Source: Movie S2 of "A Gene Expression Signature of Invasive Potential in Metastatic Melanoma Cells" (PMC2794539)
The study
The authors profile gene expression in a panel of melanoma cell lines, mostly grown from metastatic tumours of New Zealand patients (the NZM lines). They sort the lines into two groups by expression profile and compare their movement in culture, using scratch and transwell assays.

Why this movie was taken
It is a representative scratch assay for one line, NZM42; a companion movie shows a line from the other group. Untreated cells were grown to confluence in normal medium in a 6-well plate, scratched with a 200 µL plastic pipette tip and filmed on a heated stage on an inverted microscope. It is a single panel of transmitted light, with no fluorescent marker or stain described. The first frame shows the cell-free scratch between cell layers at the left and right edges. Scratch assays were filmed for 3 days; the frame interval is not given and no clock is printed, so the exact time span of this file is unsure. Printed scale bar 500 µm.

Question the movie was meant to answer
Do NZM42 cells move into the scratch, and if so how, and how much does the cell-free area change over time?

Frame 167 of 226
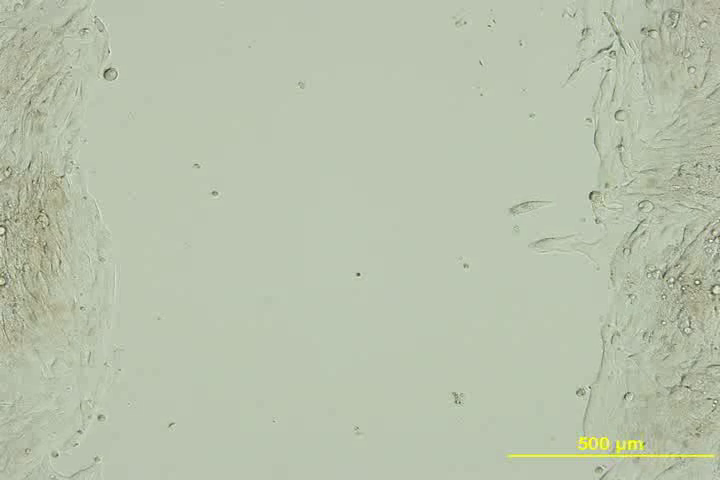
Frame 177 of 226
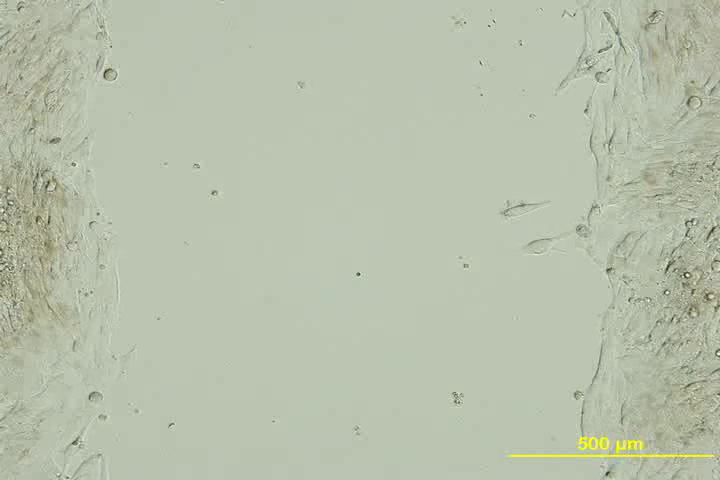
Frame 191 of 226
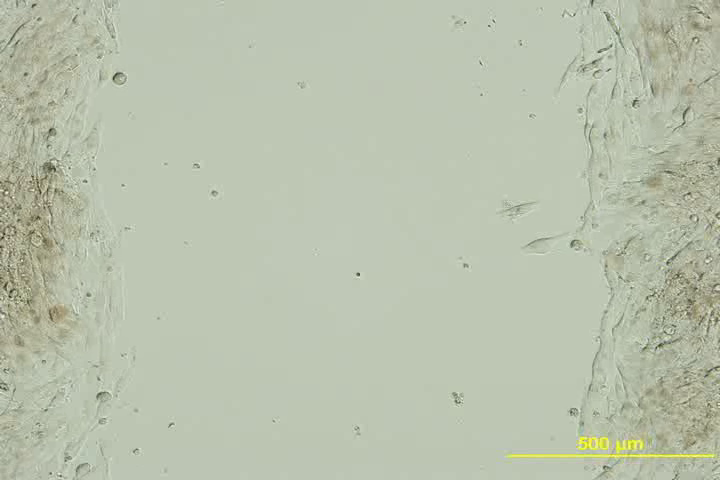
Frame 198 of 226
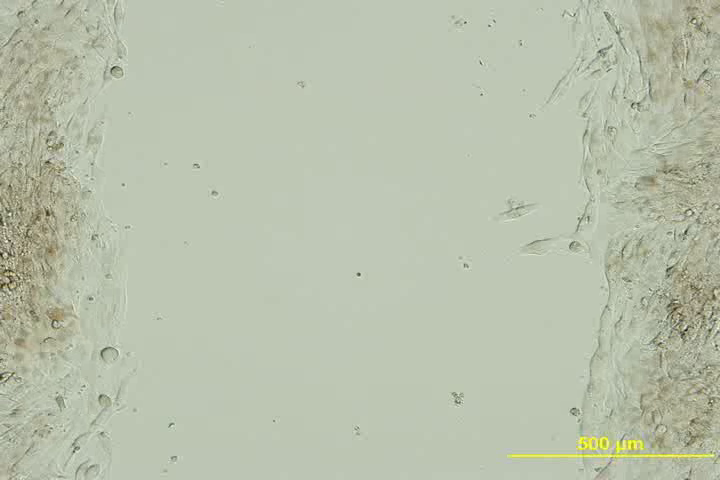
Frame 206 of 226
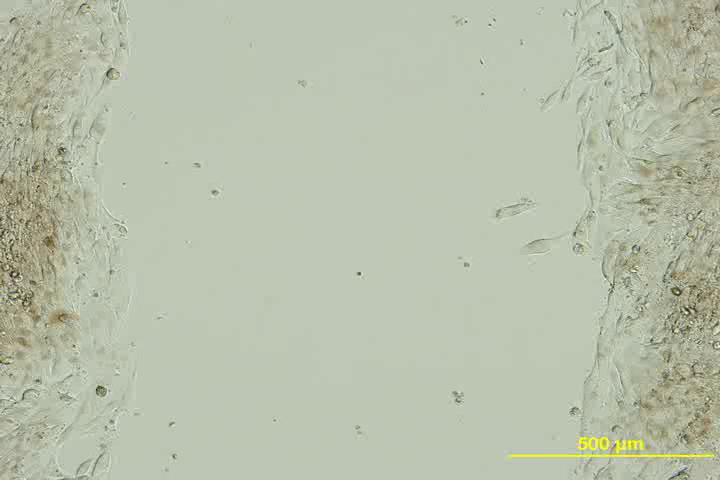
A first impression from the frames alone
The pigmented zone's border stays put while the front moves on, suggesting rear cells are not drawn into the gap. Seen: between about frames 161 and 225 the left dark border stays near the original cut, perhaps even drawing back slightly, while the pale sheet extends further. Inference: if the darkening is cell-borne pigment, it acts as a natural tracer. A fixed border means the bulk layer is not flowing forward, so the front gains ground by spreading, thinning or local division of the outermost cells. That bears on how these cells fill the scratch, which edge position alone cannot show. Alternatively, pigmented cells do cross but lighten as they spread thin.

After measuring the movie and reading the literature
Mid-left dark zone lags the pale front
In one of three strips of the left cell layer, in one film, the brown zone's edge stays put late on while the pale front advances and the visible cells behind it move slowly, but the brown edge is not a reliable marker of where particular cells are.

The first reader saw the brown zone's edge on the left stay put while the pale front moved on, and inferred that rear cells are not drawn into the scratch. The tests that would settle this, a basal view, a count of divisions, a labelled rear and replicate wells, are not available or were not run. What follows concerns visible motion in one film.

The border is clearly fixed in one of three left strips, the middle one, where the front gains about 22 px (54 µm) from frame 161. In the low strip it advances, in the top strip it is uncertain, and nowhere does it significantly draw back. Even in the middle the result depends on using the half-maximum; a fixed-absorbance contour moves 30 px outward.

The pigment is a poor tracer. The pale band darkens as well, and the absorbance profile grows in place with nearly the same shape. The border thus looks like a step in absorbance per area. Cells change speed 20-25 px ahead of it, not at it.

Tracking gives separate, limited support. In the left middle strip, thinned tracks give a rear motion of 2-3 px per 40 frames (17 tracks) against 11-12 px in the outer band (13 tracks). On the right, the rear is slower than the band in 3 of 3 strips in frames 161-201, less clearly afterwards. Left top shows no consistent difference and the left low rear moves outward late. Artificial motion was recovered, so slow motion is measurable, although the drift correction is nearly as large as the rear motion.

Some cells do cross. Of 114 left-side tracks starting just behind the border, 18 passed it, and 3 went more than 5 px beyond. Earlier, in frames 101-141, the left middle rear moved about 8 px per 40 frames (6 thinned tracks), so it slowed about three-fold. This cannot be tested in the other strips, where early tracks are too few.

I therefore favour, at about even odds, a rear that became slow as it darkened, with a faster band in front. That it is crowded, thick and melanised is inference. Visible motion at the border could supply 3-7 of the 22 px gained; spreading, division and hidden basal outflow remain untested alternatives for the rest.

The source paper reports scratch area only, in Fig. 2B. The nearest paper, on stratified TE-10 sheets, already separates the leading edge from the stratified margin, and slow dense rears are known. What is left is a pigmented melanoma example from one well, of modest interest.

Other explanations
1. Hidden basal outflow under a stationary visible surface, about 25%. For: texture tracking sees the visible surface; the band darkens rather than thinning; opposed basal and bulk flows are known in aggregates. Needs confocal or basal imaging; cannot be run on this file.

2. Pigmented cells cross and lighten as they flatten, about 15% as the main late source. For: 18 of 114 late left tracks cross x=61, left low rear moves outward, faint brown patches lie in the pale band. Against: 3 of 114 pass x=66 and 0 of 333 pass x=75 in another set, within 40 frames only; tracks that change appearance strongly are lost, which biases against seeing it.

3. Display or tracking artefact, about 10%. For: chroma blocks, selective track survival, drift correction close to rear motion. Against: luminance border, artificial-motion control.

4. Division in the pale band: untested, mitoses not counted. NZM42 rises about three- to four-fold from day 1 to 3 in Fig. S3A, read by eye. Not exclusive of the others.

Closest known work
NEAREST: PMC4556056 (opened, passages). Stratified TE-10 carcinoma sheets after scraping; leading edge and margin of the stratified region tracked separately. Same: thin front ahead of a thick rear. Differs: both margins advance there; no pigment. Left as new: a pigmented melanoma example in which the rear margin is nearly fixed in one strip, from one movie.
PMC5990758 (opened, passages): migrating monolayers, velocity falls with density, far rear at zero. Same: slow dense rear. Differs: monolayer, density measured.
PMC11285874 (opened, passages): monolayer spreading from aggregates with opposed basal and bulk flow. Supports rival 1; 3D aggregates.
PMC6069779 (opened, passages): its introduction reports wound-edge RPE cells losing pigment. Same: pale edge; differs: RPE.
PMC4208362 (opening of abstract only): what leading-edge position alone can tell.
Seven searches found no paper using a pigment border as tracer in a melanoma scratch assay.

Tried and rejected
Earlier draft claims withdrawn after a check: a five-fold slow-down (overlapping tracks; thinned about three-fold, one strip), a stalled rear on the whole left side (low strip moves), and a velocity step at the pigment border (it lies 20-25 px ahead).
Raw brown index as border: chroma blocks. Whole-pixel PIV: medians biased to zero by integer steps and held near-duplicate frames. Low-strip front unreliable before about frame 175 (jumps between 33 and 132). Right half-maximum border too graded. Early tracks ahead of the front contaminated by stationary debris. Not run: mitosis counts, blind manual tracking. Cannot be run: basal view, replicate wells. Frame interval not given, so no hourly rates.

